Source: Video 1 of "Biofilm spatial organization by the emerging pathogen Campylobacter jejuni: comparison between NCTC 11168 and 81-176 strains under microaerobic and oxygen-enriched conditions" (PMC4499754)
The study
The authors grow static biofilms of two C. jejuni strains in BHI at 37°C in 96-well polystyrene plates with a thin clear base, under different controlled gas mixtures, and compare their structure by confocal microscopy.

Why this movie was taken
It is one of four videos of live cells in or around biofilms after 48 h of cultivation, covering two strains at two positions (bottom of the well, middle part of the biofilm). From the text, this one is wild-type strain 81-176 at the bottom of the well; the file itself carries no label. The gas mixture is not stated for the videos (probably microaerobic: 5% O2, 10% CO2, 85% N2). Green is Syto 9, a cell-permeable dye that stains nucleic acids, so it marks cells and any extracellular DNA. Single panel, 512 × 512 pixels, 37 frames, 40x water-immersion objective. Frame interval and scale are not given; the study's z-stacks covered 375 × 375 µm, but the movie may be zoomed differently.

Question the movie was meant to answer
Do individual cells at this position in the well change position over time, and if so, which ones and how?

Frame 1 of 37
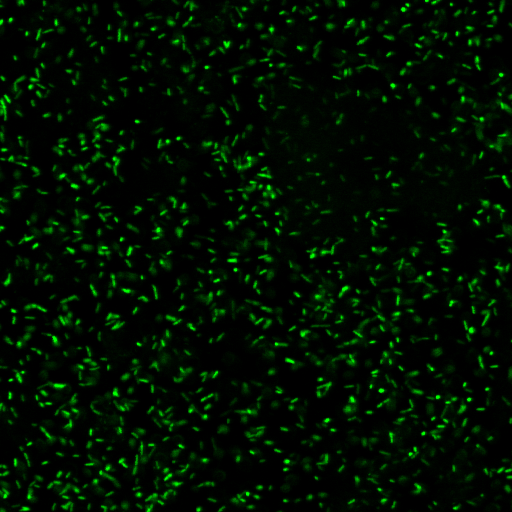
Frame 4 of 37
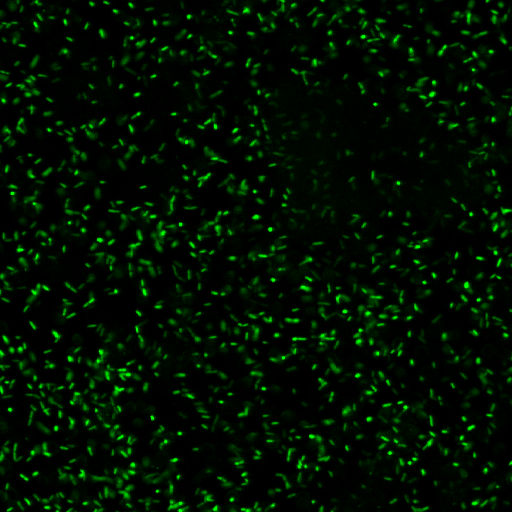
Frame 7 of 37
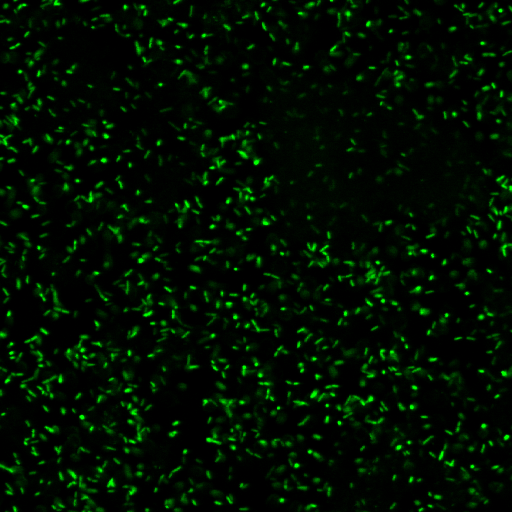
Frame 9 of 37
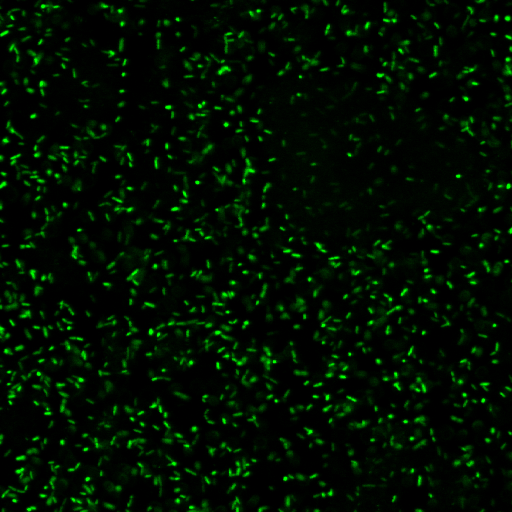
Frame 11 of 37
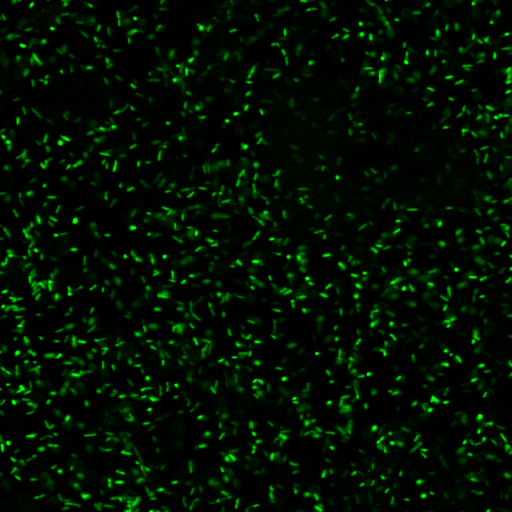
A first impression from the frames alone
A fixed, hazy zone stays underpopulated for the whole movie although swimmers enter it continually. Seen: the region keeps its place in all 37 frames and holds few, mostly dim rods, while the crowd around it is replaced every frame. A very faint haze stays fixed inside it. Inference: in a freely mixing population, random gaps should fill, as the gaps in the crowded lower left do, so something local must limit occupancy or sharp focus. Candidates are a thin cushion of matrix or dead-cell residue that lifts swimmers off the plastic, a patch of base that bonds cells poorly, a raised or tilted base, or shading by something in the light path. The dimness of the occupants favours a difference in depth or in light; the haze favours material on the base. If it is matrix, this strain's biofilm at the base would be patchy material that excludes swimmers, rather than a layer of adherent cells.

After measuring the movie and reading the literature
Fixed hazy patch where swimming bacteria look dim
One patch at the bottom of a single Campylobacter biofilm well keeps its place throughout the movie, and bacteria seen in it look about three to four times dimmer, so it seems far emptier than it is.

The cause of this patch cannot be settled from the movie: there is no depth series, no stain for the haze and no shading image, and no cell could be followed across the edge (1 unusable candidate among 2,517 linked tracks).

What is seen is simple. At the bottom of one 48 h Campylobacter jejuni well, nearly all the crowd moves between frames (lag-1 correlation 0.089). One area in the upper right keeps its place in 37 of 37 frames and has a slightly raised background. Haze covers 69-94% of it, but also 6-16% of the rest of the field, so haze alone does not define the zone.

'Underpopulated' mostly means dim. Bright cells are about eight times scarcer inside, but once dim ones are counted the deficit is a third. When the rest of the field was dimmed by computer and recounted, the best match to the zone's brightness, 4-fold, gave 37.8 cells per 10,000 pixels against 30.5 observed: about a fifth fewer, with 12-28% over the range tried.

Are the cells dim because they are out of focus? The evidence is mixed. Very broad spots are few, 13 of 413 isolated detections against 272 of 4,638 in the dimmed outside. But dim cells inside are slightly wider than dimming alone predicts, 3.74 against 3.41 pixels. A large shift in depth is unlikely; a small one remains possible.

The best guess, at about 45%, is a stained remnant, mound or plastic blemish close to the focal plane that weakens light from cells seen through it. The narrow edge and dimmer cells in 53 hazier blocks elsewhere support this. Against it, haze and dimness are unrelated inside the zone (100 tiles), neither uniform nor the patchy dimming tried reproduces the bright tail, and hazy patches in Video 3 do not dim cells.

Cells in the zone recur within 6 pixels one frame later more often (excess 0.157 of 1,778 against 0.054 of 34,590), and 2.5-3-fold dimming does not produce this. The difference is gone by three frames. Slowing by soft matrix, or confinement in a thin layer, could explain it.

Of three other movies, one has a loosely similar area, without raised persistence. The paper reports voids, channels and mixed motility but not this zone; the figures show other fields or bar charts. Extracellular DNA in 81-176 biofilms is known. What remains is one field and a caution: a fixed brightness threshold exaggerates how empty such a patch is.

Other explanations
1. Matrix or residue cushion that excludes or slows swimmers, with little optical effect (about 25%). For: residual depletion of about 20% and raised one-frame persistence. Against: most of the contrast is brightness per cell; persistence difference is gone by lag 3; Video 2's area shows none.
2. Difference in depth: raised or tilted base, or a cushion putting swimmers at the edge of focus (about 20%). For: dimness, and slightly wider dim cells than dimming predicts. Against: very broad spots are rarer, 13 of 413 against 272 of 4,638 in the dimmed outside. A z-stack is needed; cells held in a thin slice would fit.
3. Distant shading, such as dirt on lens or plate underside (about 5%). For: fixed dim zone. Against: background is raised and the edge narrow.
4. Base that bonds cells poorly (about 3%). For: few static cells. Against: most cells everywhere are unattached (lag-1 correlation 0.089), and it explains neither haze nor dimness.
5. Chance gap or compression (about 2%). Against: fixed for 37 of 37 frames and 25 times larger than any other dim area.

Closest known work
Nearest opened: PMC4148357 (passages): fixed 81-176 biofilms on glass contain DAPI-stained DNA of mucoid look, judged likely extracellular, more toward the interior. Same: strain and possible stained matrix. Differs: fixed, no swimmers. Left as new: only that a fixed hazy zone coexists with moving cells that look dim and recur slightly more often in it, in one field.
PMC4499754 (source; opened): same movie; reports heterogeneity and mixed motility, not the zone.
PMC4498105 (opened, part): 48 h NCTC 11168 and 81116 biofilms contain extracellular DNA and DNase removes them; bulk assays, no tracking in the part read.
PMC9273218 (opened, passages): bacilli tracked swimming in a Staphylococcus aureus biofilm, speed and direction modelled against local biofilm density. Same: local matrix may alter swimmers. Differs: species, real trajectories.
PMC12205082 (abstract only): Pseudomonas putida trapped intermittently in agar.

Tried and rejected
Edge-crossing tracks: 1 unusable candidate of 2,517 linked tracks; the linked-track fraction itself does not separate zone from outside (0.337 against 0.340), so it was replaced by excess over distant frames. Haze against dimness inside the zone: no relation. Uniform dimming: fails the bright tail. My earlier reading that occupants are much sharper at equal brightness (3% against 25% broad at 15-25 grey levels) shrank when the outside was dimmed first (11% at 4-fold, 8% at 5-fold), and my claim that haze fills almost the same outline was withdrawn (overlap 0.31-0.39). A check was a syntax slip, rerun as a check. Two searches for signal attenuation in biofilms gave no direct match.

